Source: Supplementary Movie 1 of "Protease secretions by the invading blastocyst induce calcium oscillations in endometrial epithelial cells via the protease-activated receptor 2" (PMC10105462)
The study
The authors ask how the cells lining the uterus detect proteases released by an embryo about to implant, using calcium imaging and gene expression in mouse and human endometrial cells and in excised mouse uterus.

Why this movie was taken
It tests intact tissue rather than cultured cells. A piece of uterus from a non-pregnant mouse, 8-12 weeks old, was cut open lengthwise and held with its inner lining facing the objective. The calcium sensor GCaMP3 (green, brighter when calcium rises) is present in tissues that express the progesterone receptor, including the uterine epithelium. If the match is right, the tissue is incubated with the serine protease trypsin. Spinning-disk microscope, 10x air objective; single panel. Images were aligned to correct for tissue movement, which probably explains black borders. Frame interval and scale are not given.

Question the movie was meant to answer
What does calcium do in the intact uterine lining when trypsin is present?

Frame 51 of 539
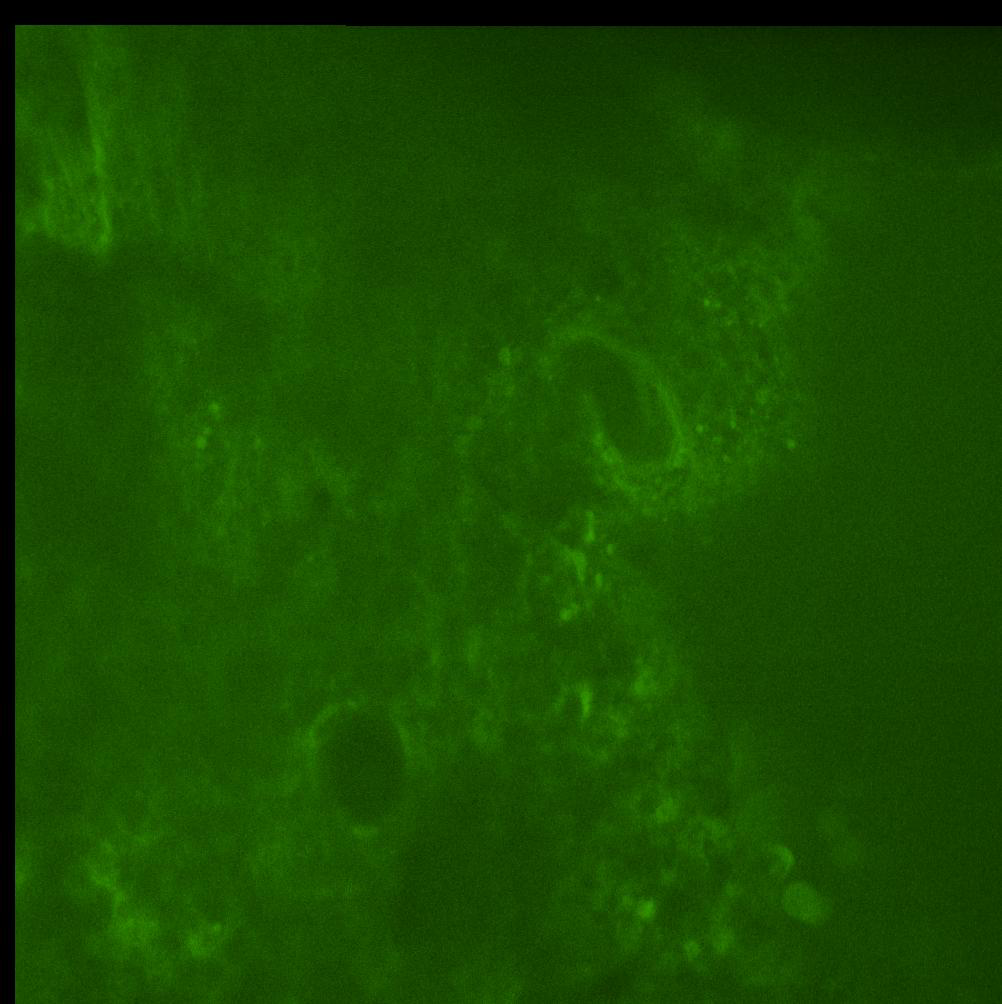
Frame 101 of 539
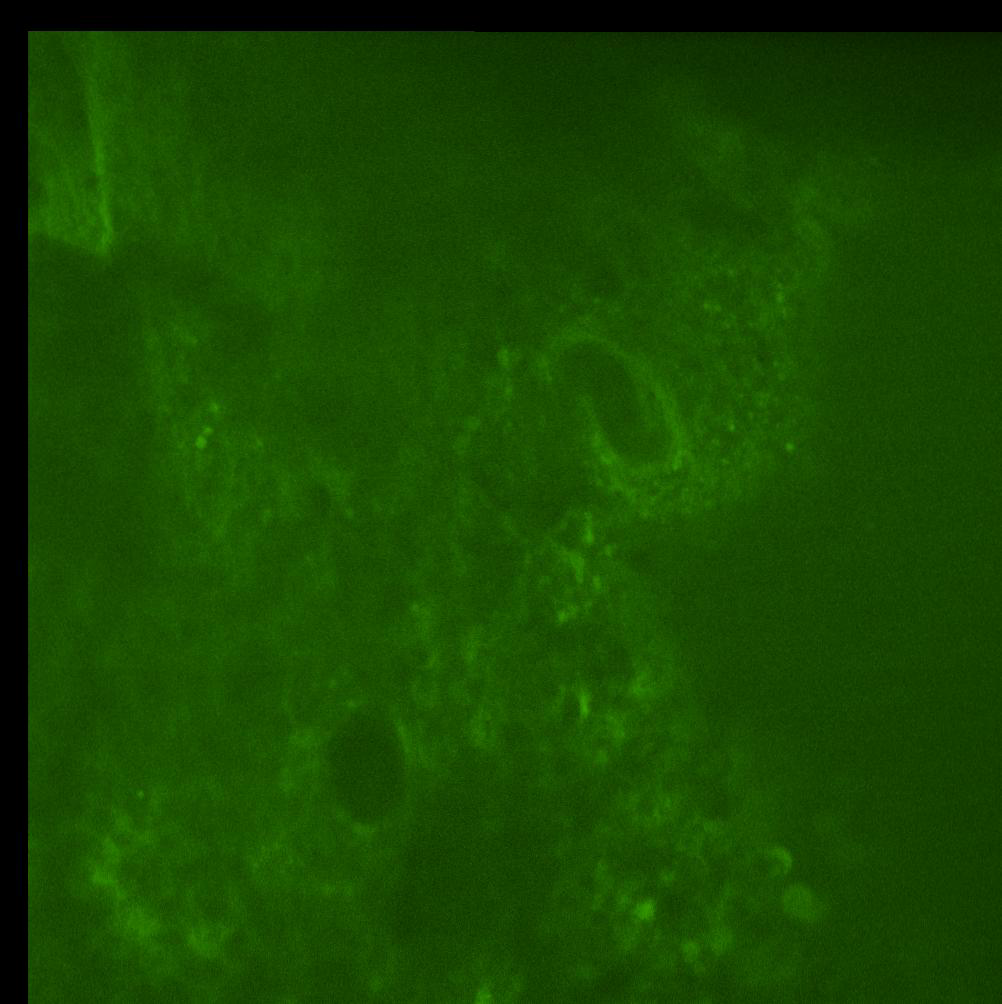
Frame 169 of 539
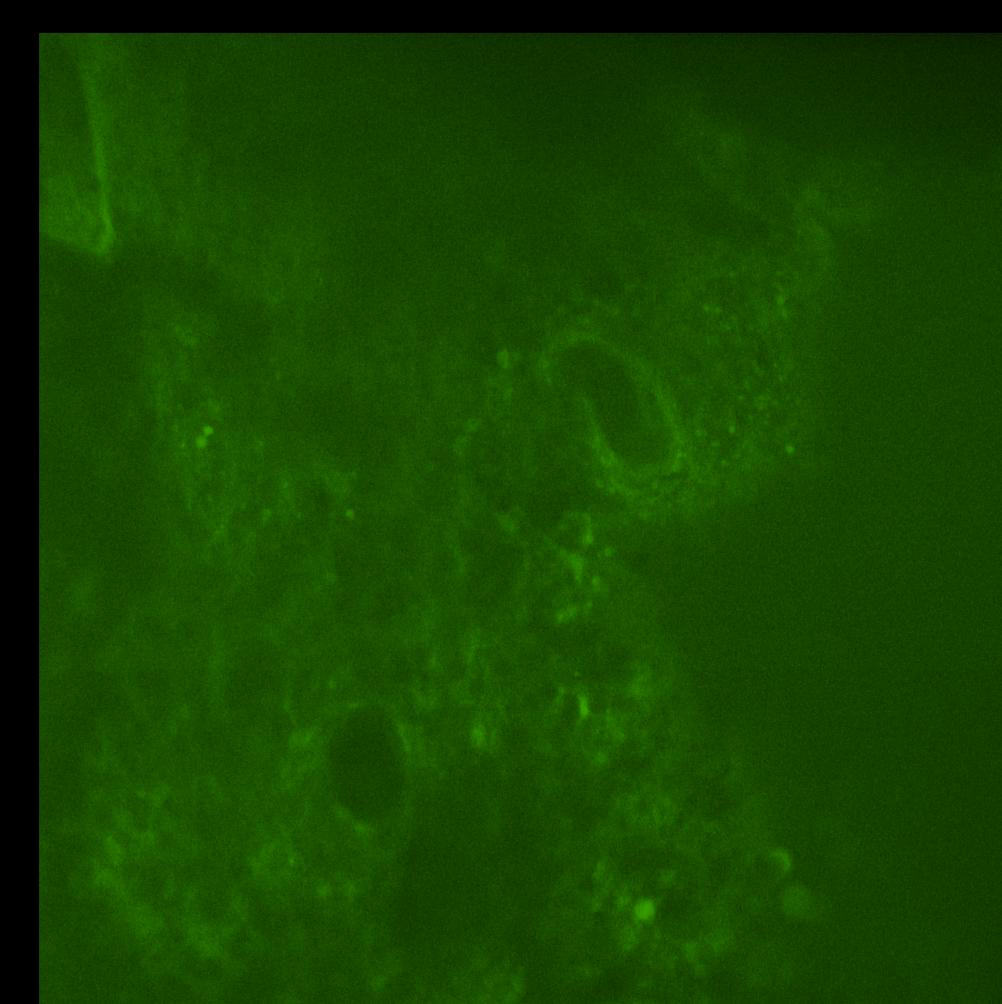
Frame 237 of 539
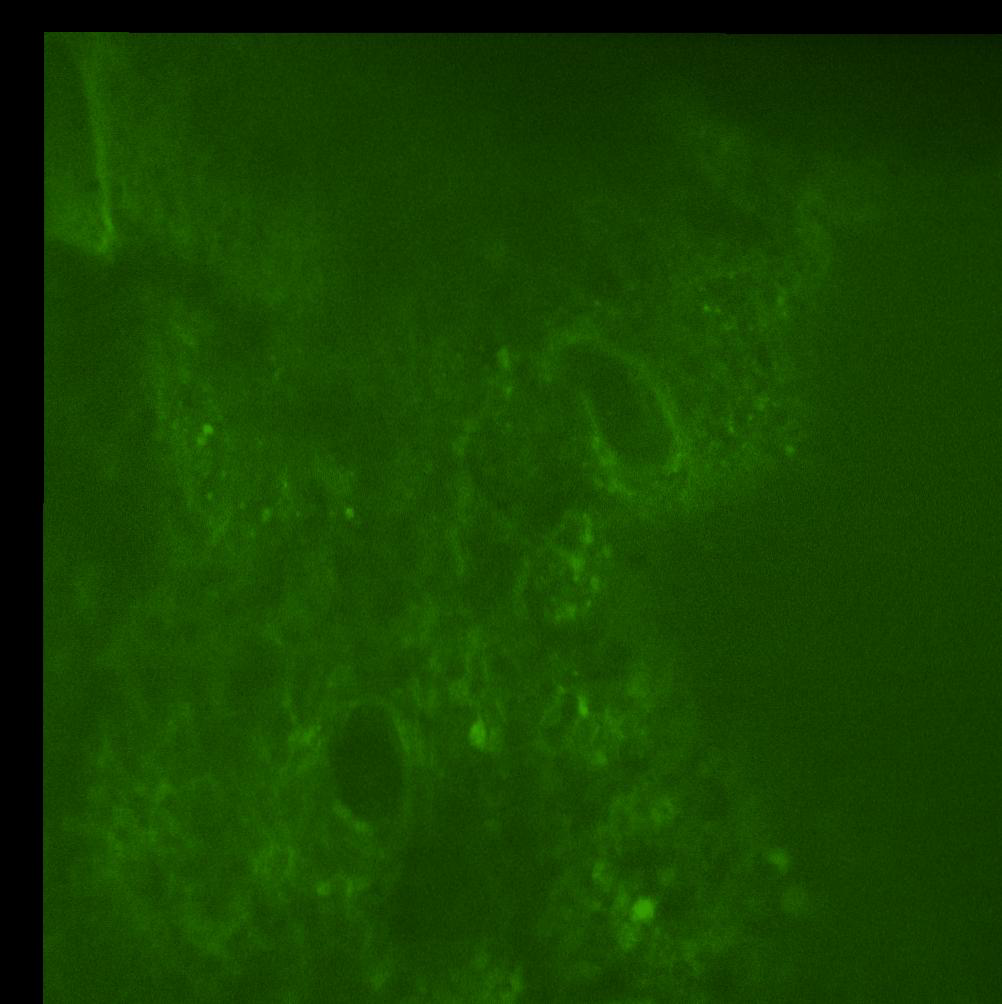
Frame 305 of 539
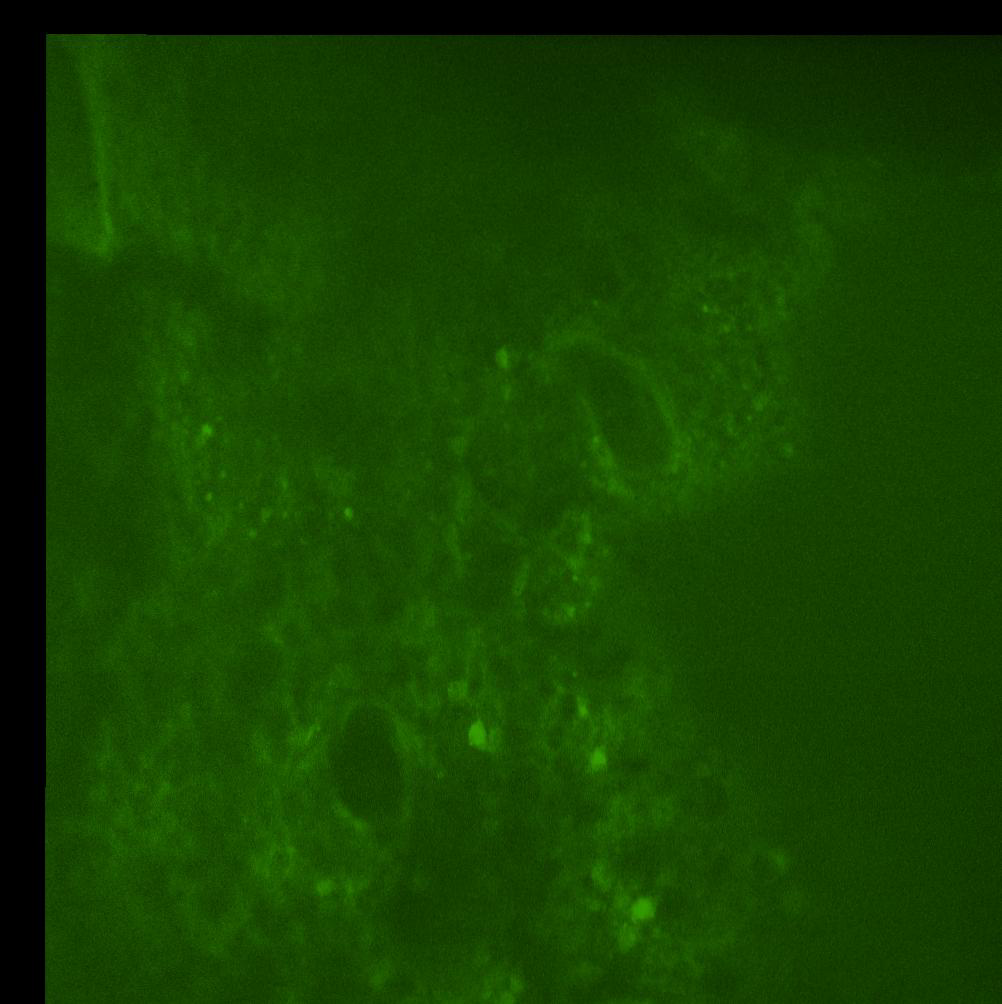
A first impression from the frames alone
One stretch of pit wall fires again and again at a slow, loosely regular pace. Frames: this wall segment brightens near 48, 84, 139, 219, 279, 346, 396 and 477, and is a distinct crescent at 216-237. The intervals are about 36 to 81 frames, averaging about 60, while the opening keeps its outline during each rise. Most other sites fire only once or irregularly. Known: trypsin acting on PAR2 can drive calcium oscillations in cultured uterine epithelium, and mural cells of small vessels also oscillate spontaneously. Inference: this may be a local oscillator in gland epithelium, or a vessel pacemaker mistaken for a gland. The frame interval is unknown, so the period in seconds is unknown.

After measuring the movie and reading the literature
A patch of pit wall flashes calcium repeatedly
A thin strip on one side of a small hole in opened mouse uterus brightens eight times at uneven intervals, which looks like the ordinary calcium oscillation the source paper already reports for this tissue.

Two things are not shown: what kind of cell this is, and that trypsin drives it. The movie has no cell markers, scale or frame interval, and treatments rest on file order.

What is seen is firm. In a piece of opened mouse uterus carrying a calcium sensor, a strip on the lower-left wall of a dark oval pit brightens and fades in place. All 8 of the reader's 8 events are there, with a ninth weak one. Each of the eight is 4-8% above baseline against 0.6% noise and lasts about 12-16 frames at half height. Three other wall sectors stay flat. Difference images show a thin crescent with no dark partner, so the image did not slide. The pit keeps its area and position and the whole field does not brighten. The simplest reading is a local calcium signal.

The timing is less special than suggested. Eight events average 61 frames apart with a coefficient of variation of 0.26; nine give 54 and 0.28. This is more regular than random firing with a recovery time up to 20 frames, borderline at 25, and not at 30. The spectrum has no 60-frame peak. 'Repeated, loosely spaced' holds; 'pacemaker' does not.

Nor is it unique. A second arc on the same wall fires 6 times, with no detected timing link. About six other places fire at least five times with similar regularity, although the sign-flipped control for that count separates poorly. In the other movies I imaged the top six candidates each: 6 of 6 are localised spots in the presumed agonist movie, about 5 of 6 in presumed plain bath, and 1 of 6 in presumed zero calcium. The bath result speaks against tying this arc to trypsin. The zero-calcium result fits the paper's 'strongly reduced', not absent.

The source paper reports this kind of event: oscillations in intact uterus, more with trypsin or agonist, some in bath, few without calcium. Its cultured epithelial cells give unevenly spaced repeated peaks, and cultured human uterine epithelium does too (PMC8381647). I could not open Supplementary Fig. 6, only its legend, so this arc may already be the plotted cell.

The best reading is an ordinary local oscillation in one or a few cells at the pit edge, epithelial with even odds. A vessel-wall cell remains possible, though the pit does not narrow during events. What is left as new is a location, in one pit of one movie, which is minor without identification.

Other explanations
1. Vessel mural or smooth-muscle oscillator (0.15). For: thin arc along a round lumen; progesterone-receptor Cre may label non-epithelial cells (established knowledge). Against: pit area does not change with the events (r = 0.01); brain arteriole mural cells signal about 7-8 times per min and track diameter, but different tissue and unknown frame time make this weak. The pit's equivalent diameter is about 90 px; without a scale it cannot separate vessel, gland or fold.
2. Stromal cell beside the pit (0.08). Cultured stromal cells do not oscillate to trypsin, but spontaneous or damage-driven activity is not excluded.
3. Focus, drift, bleaching or registration artefact (0.02). Against: flat opposite wall, uncorrelated centroid, area and global brightness, no paired dark edge. The early bleaching flattens before the first event (a check traces).
4. True fixed-period pacemaker (below 0.1). For: CV 0.26 beats dead times up to 20 frames. Against: no 60-frame spectral peak; not distinguishable at 30 frames; the weak ninth event shortens two intervals to 36 and 45.

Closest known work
PMC10105462 (source; opened in parts) is nearest: same tissue, same sensor, oscillations in intact uterus. Left as new: only the position, two arcs on one pit wall (1 pit, 1 movie), and interval statistics.
PMC8381647 (opened in parts): trypsin gives oscillations of variable frequency and amplitude in human primary uterine epithelium and Ishikawa cells, with occasional spontaneous activity before trypsin; culture, not tissue.
PMC8294852 (opened in parts): mural-cell calcium signals in brain; the vessel rival, different organ and faster.
PMC12158927 (opened for one search word; abstract): trypsin-induced calcium entry and LEFTY2 in endometrium; the word search returned only the reference list.
Other searches gave nothing closer for intact uterine gland or mural imaging.

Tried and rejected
Image shift, focus, bleaching and global brightness (rejected). Coupling between the two arcs (not detected, 8 and 6 events, so low power). Spread of an event along the arc: half-rise is 1-5 frames later at larger angles in events 1, 2, 6 and 8 and inconsistent in the others, so not claimed. Fixed period (not shown). Rate comparison between movies: two detectors were contaminated by dark or moving borders and the third gave 6.3%, 8.3% and 1.2% of blocks with at least 4 events in other2, other3 and other4, but frame interval and brightness differ, so no rate claim is made; on that count the presumed bath movie is not lower than the presumed agonist movie, which goes against a drug effect. Corrected since the first report: 'about ten other places' (now six), and the suggestion that the presumed calcium-free movie held no cell (1 of 6 candidates is a clear spot). The sign-flip control separated poorly.

